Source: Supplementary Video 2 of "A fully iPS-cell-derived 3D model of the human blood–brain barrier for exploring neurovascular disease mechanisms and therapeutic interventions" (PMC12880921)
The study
The authors turn human induced pluripotent stem cells into endothelial cells, mural cells (pericytes or smooth muscle cells) and astrocytes, grow them together in a fibrin gel in a microfluidic chip, and test how far the culture resembles the blood–brain barrier.

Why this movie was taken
It is part of the functional tests of the endothelial cells in the 3D model. Cells were loaded with Fluo-4, a dye that brightens when calcium inside the cell rises, and calcium was added to the medium. They were filmed on an inverted widefield-type microscope (470 nm excitation). One panel; false colour shows Fluo-4 signal, but no colour key is given. The printed clock runs from 0.0 to 20.6 s; the methods instead state one image every 5 s. The picture and clock are dimmed in the last frame, probably an editing fade. No scale bar; the moment of calcium addition and the type of mural cell are not stated.

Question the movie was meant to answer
Does the calcium signal in the cells change after calcium is added to the medium, and if so, when, where and in which cells?

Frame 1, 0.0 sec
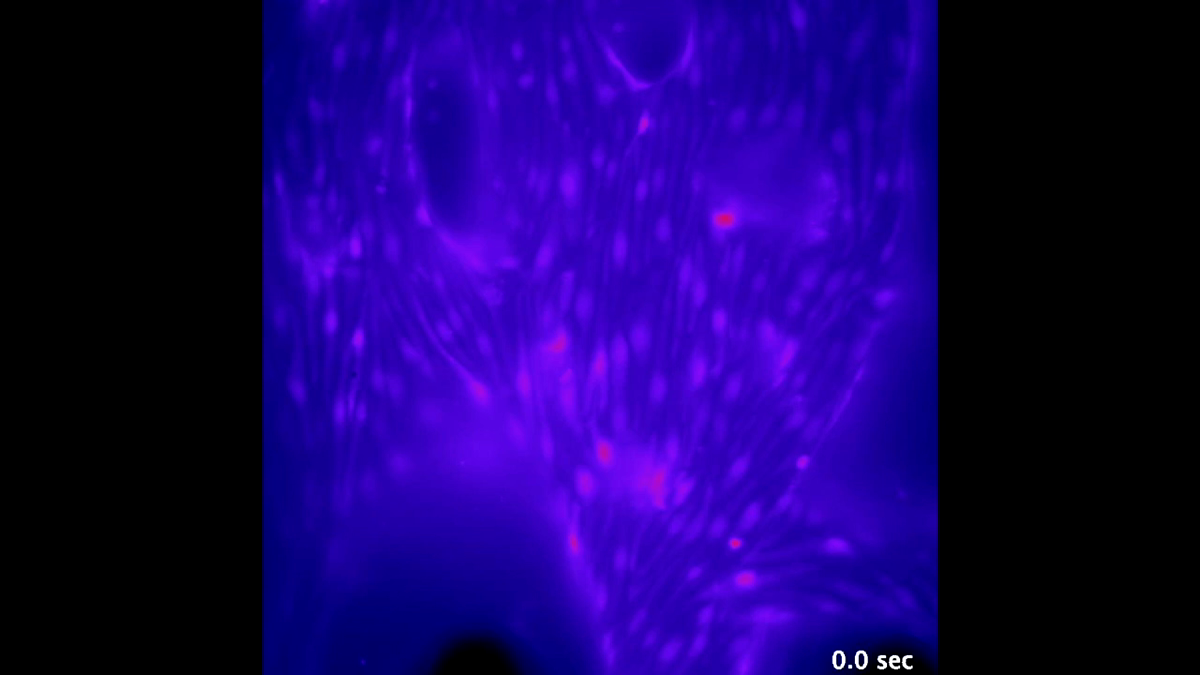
The culture is a continuous network of living human cells in fibrin, built from endothelial cells, mural cells and astrocytes. Long, narrow cells lie side by side in sheets and bundles, converging into a tapering tract and curving around darker, rounded gaps. In the authors' blood-flow movie of the same model, blood fills broad branching tubes that bend around rounded islands where no blood runs, so these gaps are probably such gel islands and the tract probably a vessel wall, though nothing here marks a lumen. The oval bright spots are probably cell bodies, thickest around the nucleus. The spindle shape fits aligned endothelial or mural cells, but Fluo-4 loads any cell type, so identity cannot be read here.

Resting cells generally hold cytosolic calcium near 100 nM, about ten-thousandfold below typical extracellular levels, by pumping it out or into the endoplasmic reticulum. Adding calcium steepens the inward gradient and tests whether calcium enters through membrane channels, perhaps amplified by store release. In endothelium such a rise can drive nitric oxide production and alter junctions; in mural cells it can trigger contraction.

Most cells now share a low, fairly even Fluo-4 signal, consistent with rest, while a few scattered bodies are brighter. Those few could be spontaneously active, heavily dye-loaded, rounded or damaged, and overlapping cells add to the diffuse patches. Fluo-4 is not ratiometric, so only change over time can separate these. This frame is the reference, though calcium addition is not timed.

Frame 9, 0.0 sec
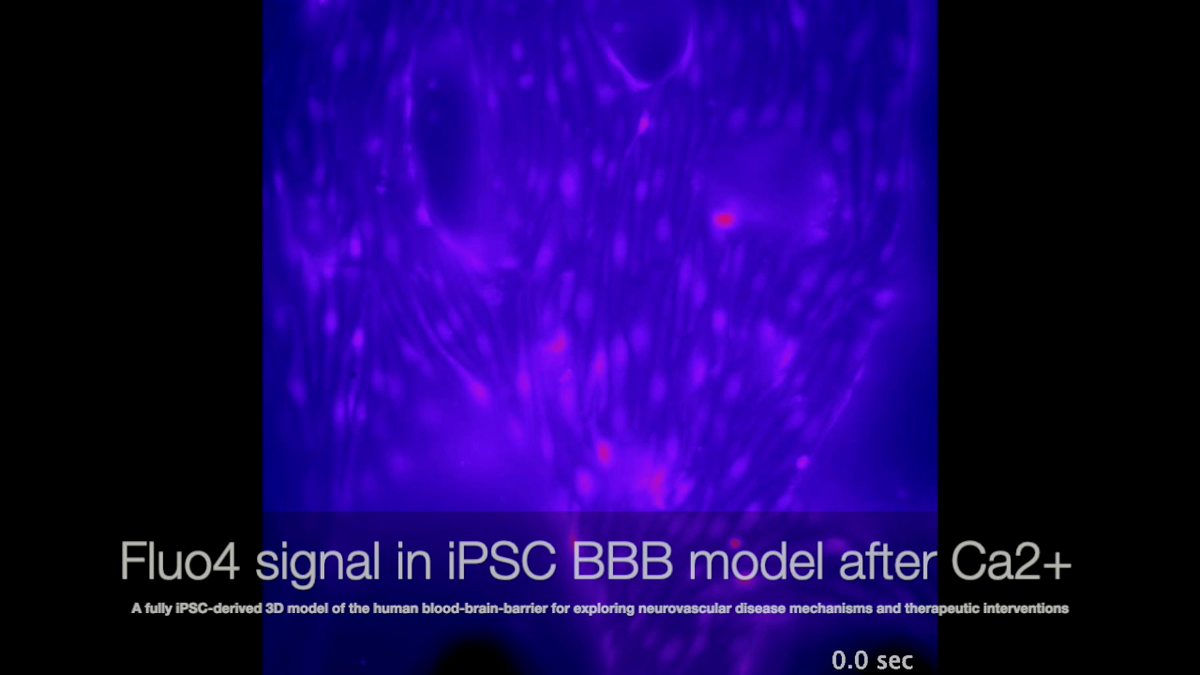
The cells show no calcium response here: the clock stays at 0.0 s and the same few bright cell bodies keep the same Fluo-4 signal, so this is probably one image held under a title. The apparent dimming of cells in the lower tract comes from the title's dark band, not from calcium leaving the cytosol. A held image also cannot show whether the bright cells are steadily loaded or caught mid-spike.

The title does add "after Ca2+", so the earlier reading of this frame as a resting reference needs a caution: calcium may already have been added. If so, the low, even signal across most cells could mean that the ions have not yet reached them through the medium and fibrin, or that pumps and closed channels are still holding cytosolic calcium down. If addition comes later, it is simply baseline. Only the frames after the clock starts can help separate these possibilities.

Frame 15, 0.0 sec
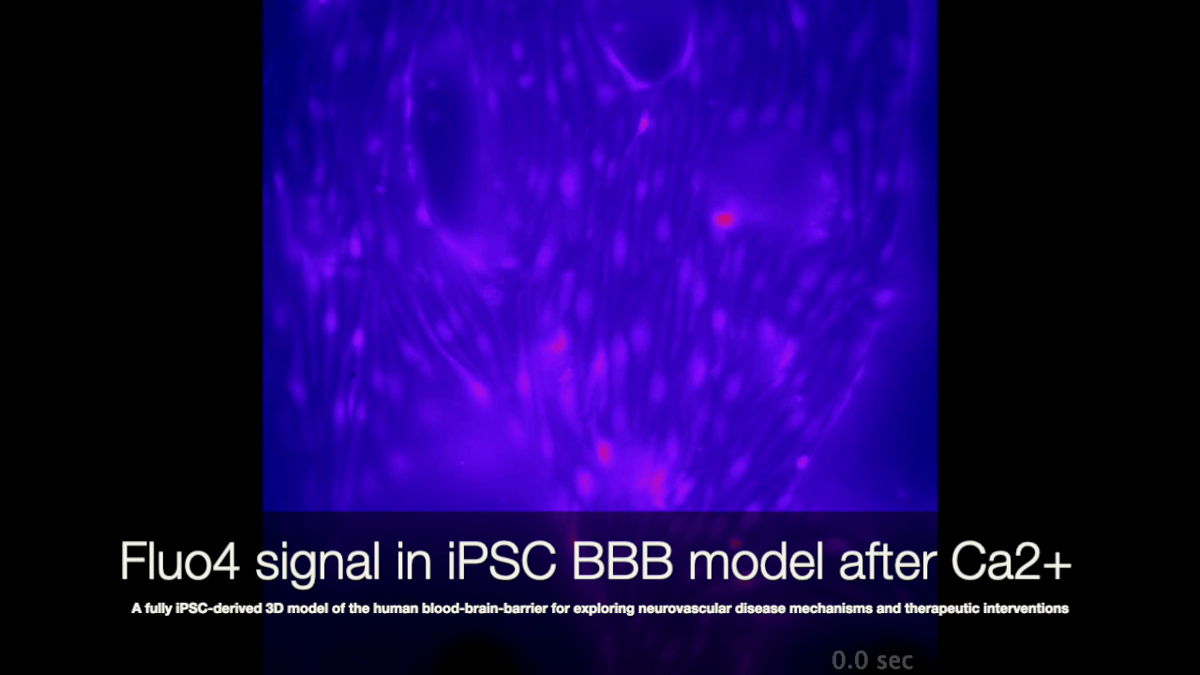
The cells show no calcium change over this interval: the same few cell bodies stay bright, their neighbours keep the same low Fluo-4 signal, and the clock remains at 0.0 s. The only loss of signal, in cells of the lower tract, follows the darkening title band rather than any removal of calcium from the cytosol.

Because this is most likely still one held image, the steadiness says nothing about whether pumps are holding calcium down or whether the bright cells are stably loaded or mid-spike. The response to added calcium remains untested until the clock moves.

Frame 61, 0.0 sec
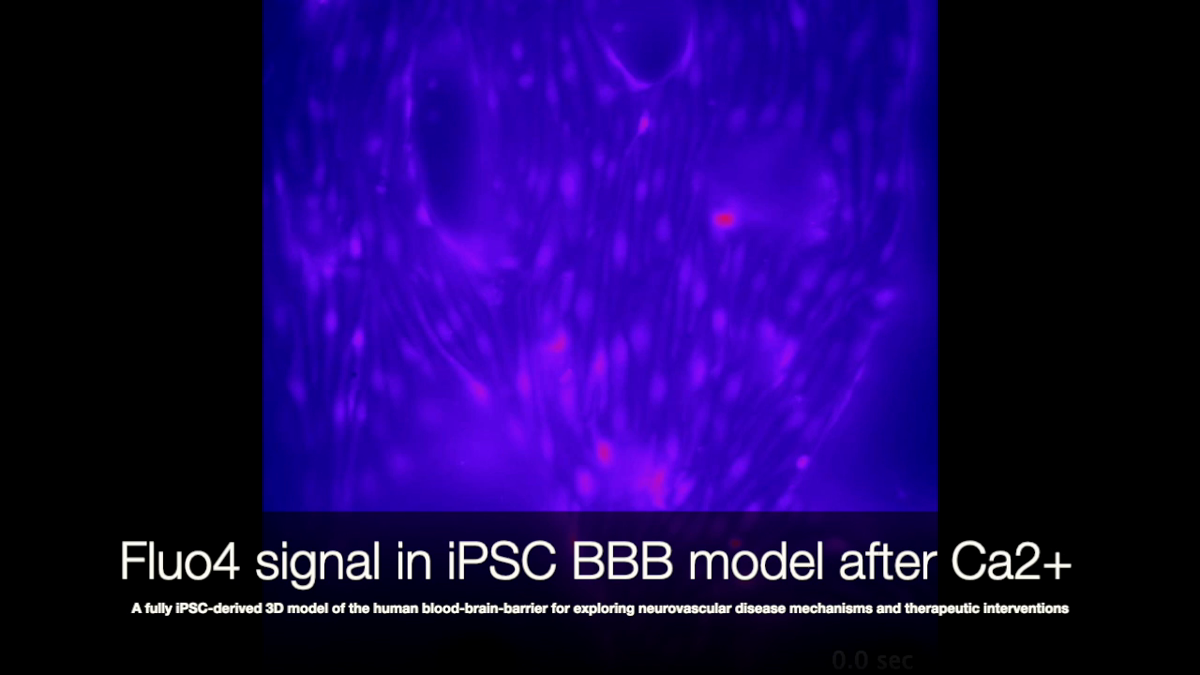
The cells again show no calcium change: the same few cell bodies carry the strongest Fluo-4 signal, the aligned cells around them stay low and even, and the clock has not left 0.0 s. Cells of the lower tract are hidden a little further by the darkening title band, which also fades the clock, so their lost signal is not calcium being pumped out or stored.

Since this is probably still the same held image, it adds no biological time. It cannot tell us whether calcium has reached the cells, or whether the bright bodies are active, heavily loaded or damaged. The pattern above the band remains the starting point against which any later rise, cell by cell or spreading between neighbours, has to be judged.

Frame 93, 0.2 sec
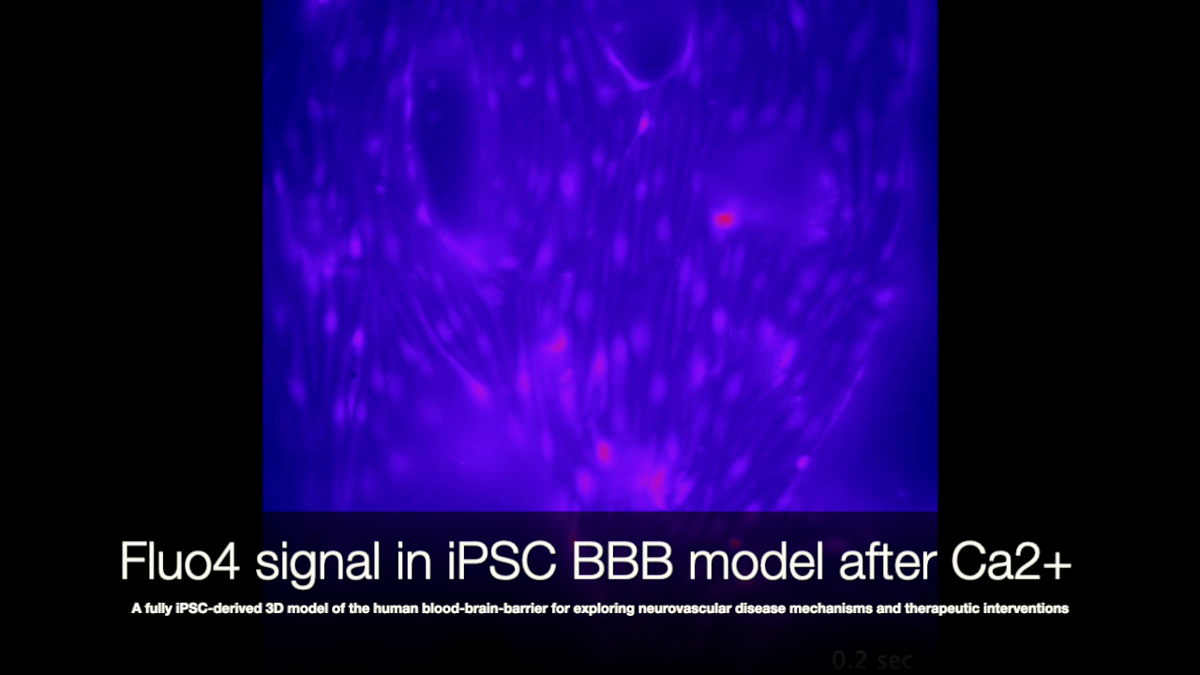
The cells are still holding cytosolic calcium steady in the first step after the clock leaves 0.0 s. The same few cell bodies stay brightest, including the one beside the rounded pale area, while the aligned spindle cells around them keep their low, even Fluo-4 signal. No cell visibly brightens, and no rise passes between neighbours.

What this steadiness means depends on the true interval. If it is 0.2 s, it is uninformative: calcium transients in endothelial and mural cells usually last seconds or longer, so a bright cell in mid-transient would look unchanged. If successive images were really 5 s apart, as the methods state, the unchanged bright bodies would lean toward stable dye loading, damage or sustained high calcium rather than a brief spike. Across the other cells, pumps probably still balance calcium leak, or added calcium has not yet reached them.

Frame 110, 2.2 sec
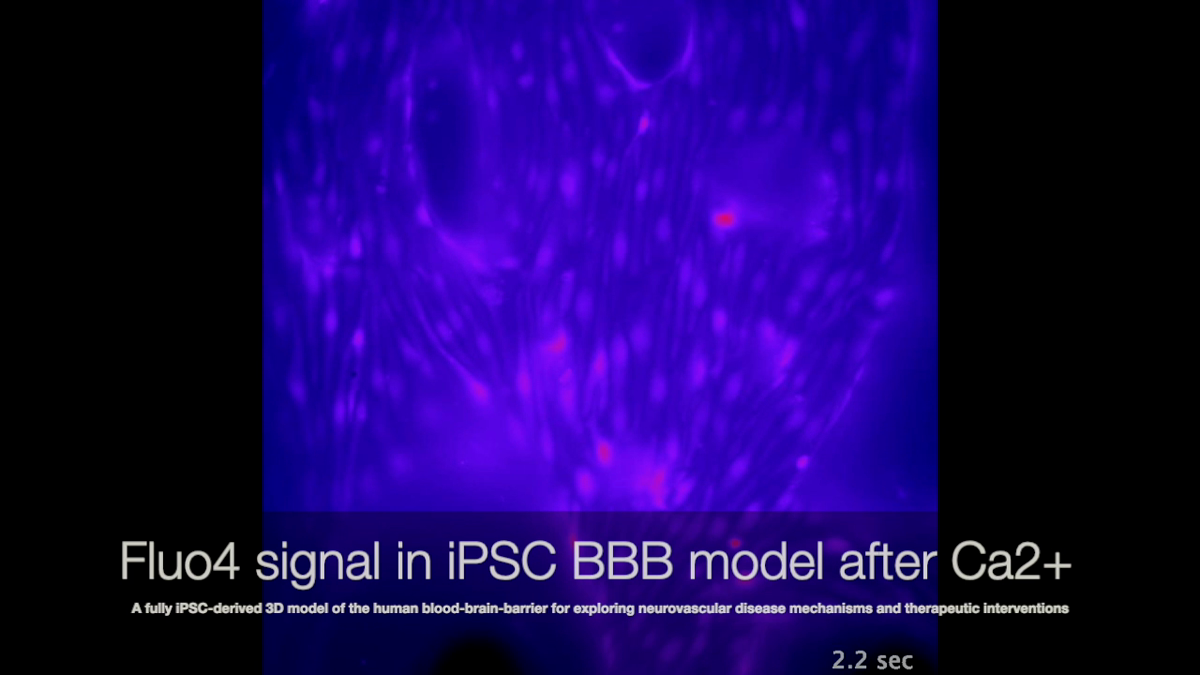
The cells are still holding cytosolic calcium steady two seconds into the clock. The same bright bodies, including the one beside the rounded pale area and those where the tract narrows, keep their Fluo-4 signal, and no spindle cell lights up or passes a rise to a neighbour. Cells emerging in the lower tract are being uncovered by the fading title, not responding.

This longer steadiness makes a brief calcium spike less likely in the bright cells, favouring heavy dye loading, damage or sustained high calcium. If the clock is real, a slow transient could still look flat over two seconds. If its 0.2 s steps each stand for a 5 s image, the plateau would last nearly a minute, and a short spike would be hard to defend. For the remaining cells, pumping probably still matches calcium entry, either because added calcium has not reached them or because few entry channels are open.

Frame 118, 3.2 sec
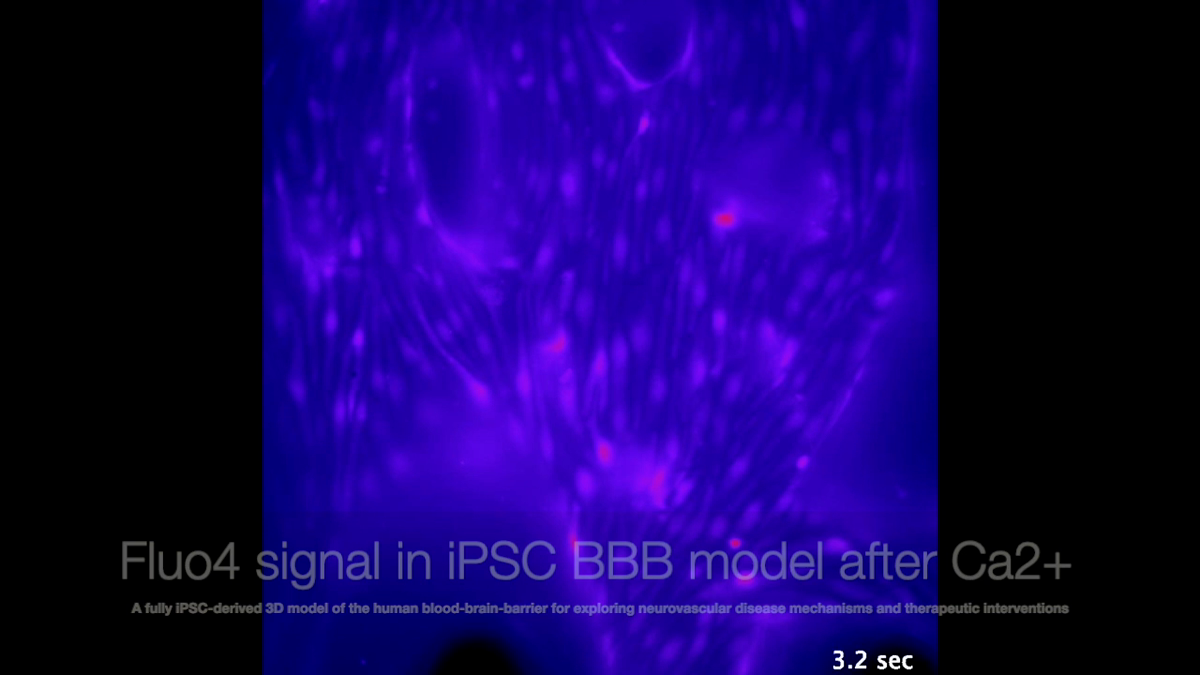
The cells show no calcium rise over this second; instead the Fluo-4 signal sags, and unevenly. It falls by about a tenth in the middle of the tract, where the culture looks thickest, but by only about 3% or less at the rims of the two gaps and along the free side. The diffuse glow between and over the spindle cells thins gradually, several bright bodies in the tract weaken a little, and the aligned cells stand out more crisply without moving. No cell or front leads the loss, which argues against cells individually pumping calcium out. Its concentration over the thick middle fits less haze from out-of-focus layers, through a small focus shift or stray dye being diluted as medium goes in. Photobleaching or a common fall in cytosolic calcium should also have dimmed the rims, so both explain it less well.

The brightest body beside the rounded pale area persists, adding to the case for stable loading, damage or sustained high calcium over a short spike. Bright bodies in the lower tract are being uncovered as the title fades, so they are not new responders. Added calcium therefore has no visible effect on the cytosol yet, and any later rise must be judged against this slightly lower baseline.

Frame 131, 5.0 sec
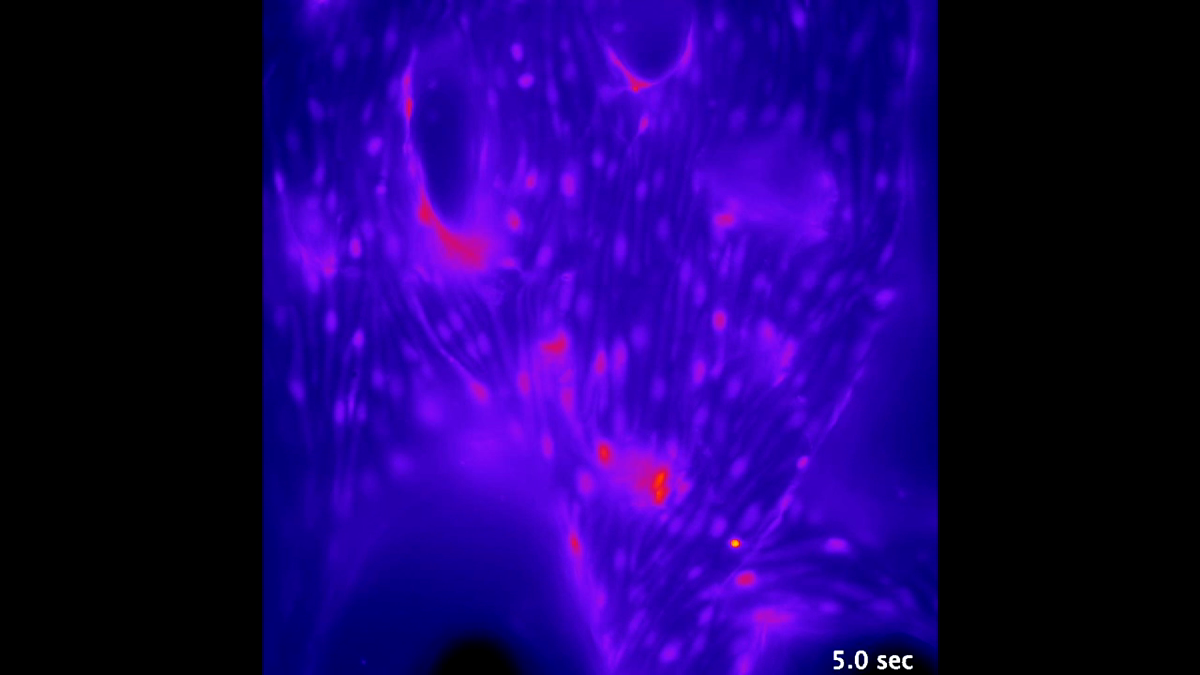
Some cells are now raising cytosolic calcium, the first response in the movie. Fluo-4 climbs steadily in cells lining the oval gap, in the curved margin of the gap above, in the cluster where the tract narrows, and in scattered cell bodies. Many spindle cells between them change little. The sites brighten nearly together with no travelling front, which fits added calcium reaching many cells at once better than a wave relayed between neighbours. Entry through membrane channels, perhaps with store release, is probably outpacing the pumps; why these cells lead, by type, exposure or dye load, is unknown.

A focus shift probably contributes, since some bodies and the tiny intense spot in the lower tract, perhaps a rounded cell or debris, also sharpen. It explains less well the strengthening of broad, still-blurred patches. The body beside the pale area fades as others rise, arguing against a uniform brightness change and weakening my earlier case for stable loading there, unless it left focus. The climb lasts about 1.5 s by the clock, longer if images were 5 s apart.

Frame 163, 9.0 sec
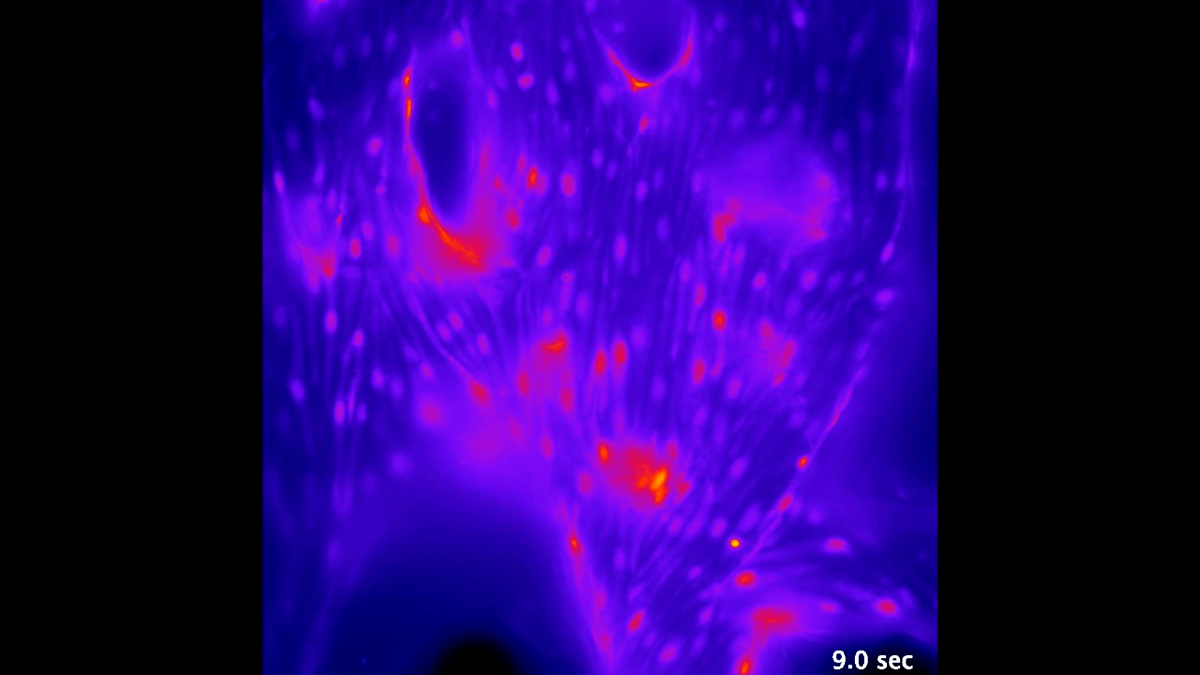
More cells are now raising cytosolic calcium, and those that responded first keep climbing. A cell beside the oval gap brightens early in the interval. Others follow over the next few seconds, in mid-tract, along the tract's free edge and in the lower bundle, while the gap margins and the cluster where the tract narrows intensify. By the end about half of the visible cell bodies are at least 30% brighter than before the response. The staggered, scattered recruitment shows no travelling front, so cells probably cross their own entry or release thresholds at different times. None clearly falls back, so calcium entry, perhaps through store-operated or other channels, still seems to exceed removal.

Many cell bodies brighten without changing outline, while the tiny intense spot hardly changes although it stays below the top of the display range. Focus therefore explains less of this rise than before, although the gap rim still sharpens. Many mid-tract spindle cells remain low, but cell type cannot be assigned. Beside the pale area the main riser is a neighbour: an elongated body next to the one that had faded climbs by more than half, while the faded body itself only regains about its starting level, partly under its neighbour's glow. Its earlier brightness therefore belongs to a different history from the new response.

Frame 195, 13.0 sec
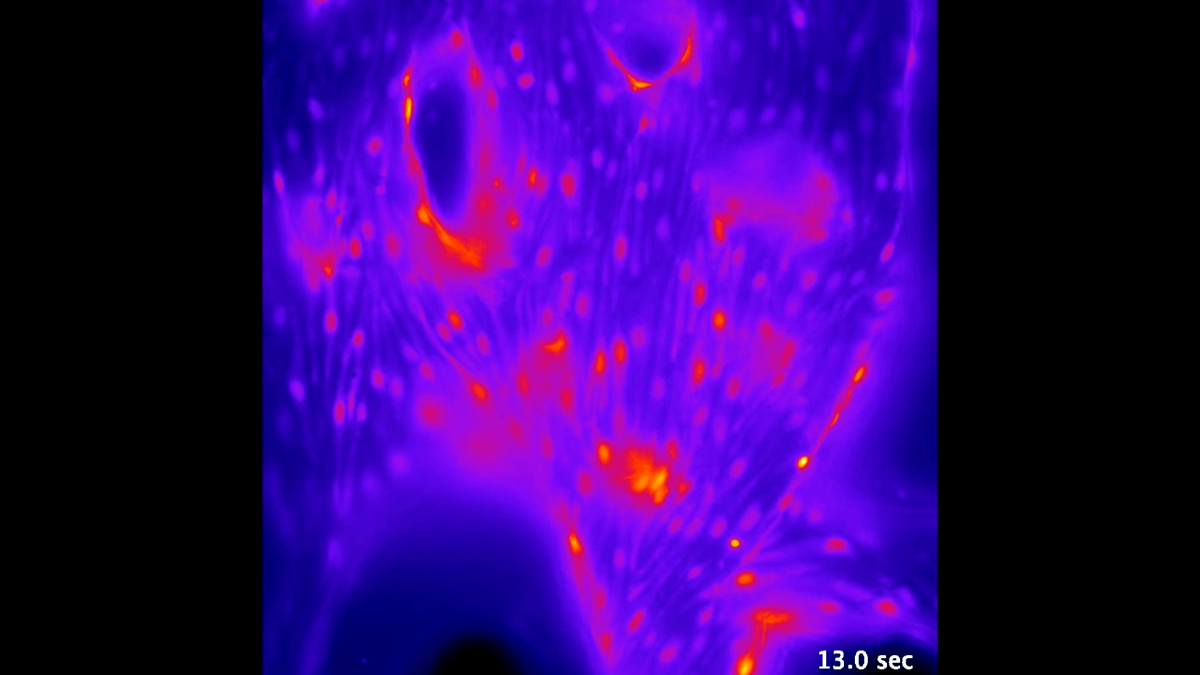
The culture is still gaining cytosolic calcium, and the strongest new responses come from cells along the tract's free edge. One edge cell brightens sharply, passing half of its rise near 11 s. A second body further up the edge follows about a second later, and the thin stretch between them lights up more gradually, ending as a bright, beaded line. In chains of human endothelial cells a calcium wave passes on in about 1.8 s per cell (PMC3531288), so a relay through gap junctions or released ATP is possible if the clock is real. But the further body leads the stretch between, which fits cells crossing their own thresholds at least as well. Elsewhere recruitment stays scattered, with a strong late riser on the far wall of the oval gap and others in mid-tract, so no front crosses the culture.

Cells in the cluster where the tract narrows and most mid-tract cells keep climbing at similar rates; the cell beside the oval gap that rose early is now almost level, as if its own entry and pumping have come into balance. No recovery is visible, so entry generally still exceeds removal. Spindle cells between the bright bodies also lift by roughly a fifth while the dark interior of the oval gap stays unchanged, so stray light is unlikely to account for all of it. Stable cell outlines make focus an unlikely main cause.

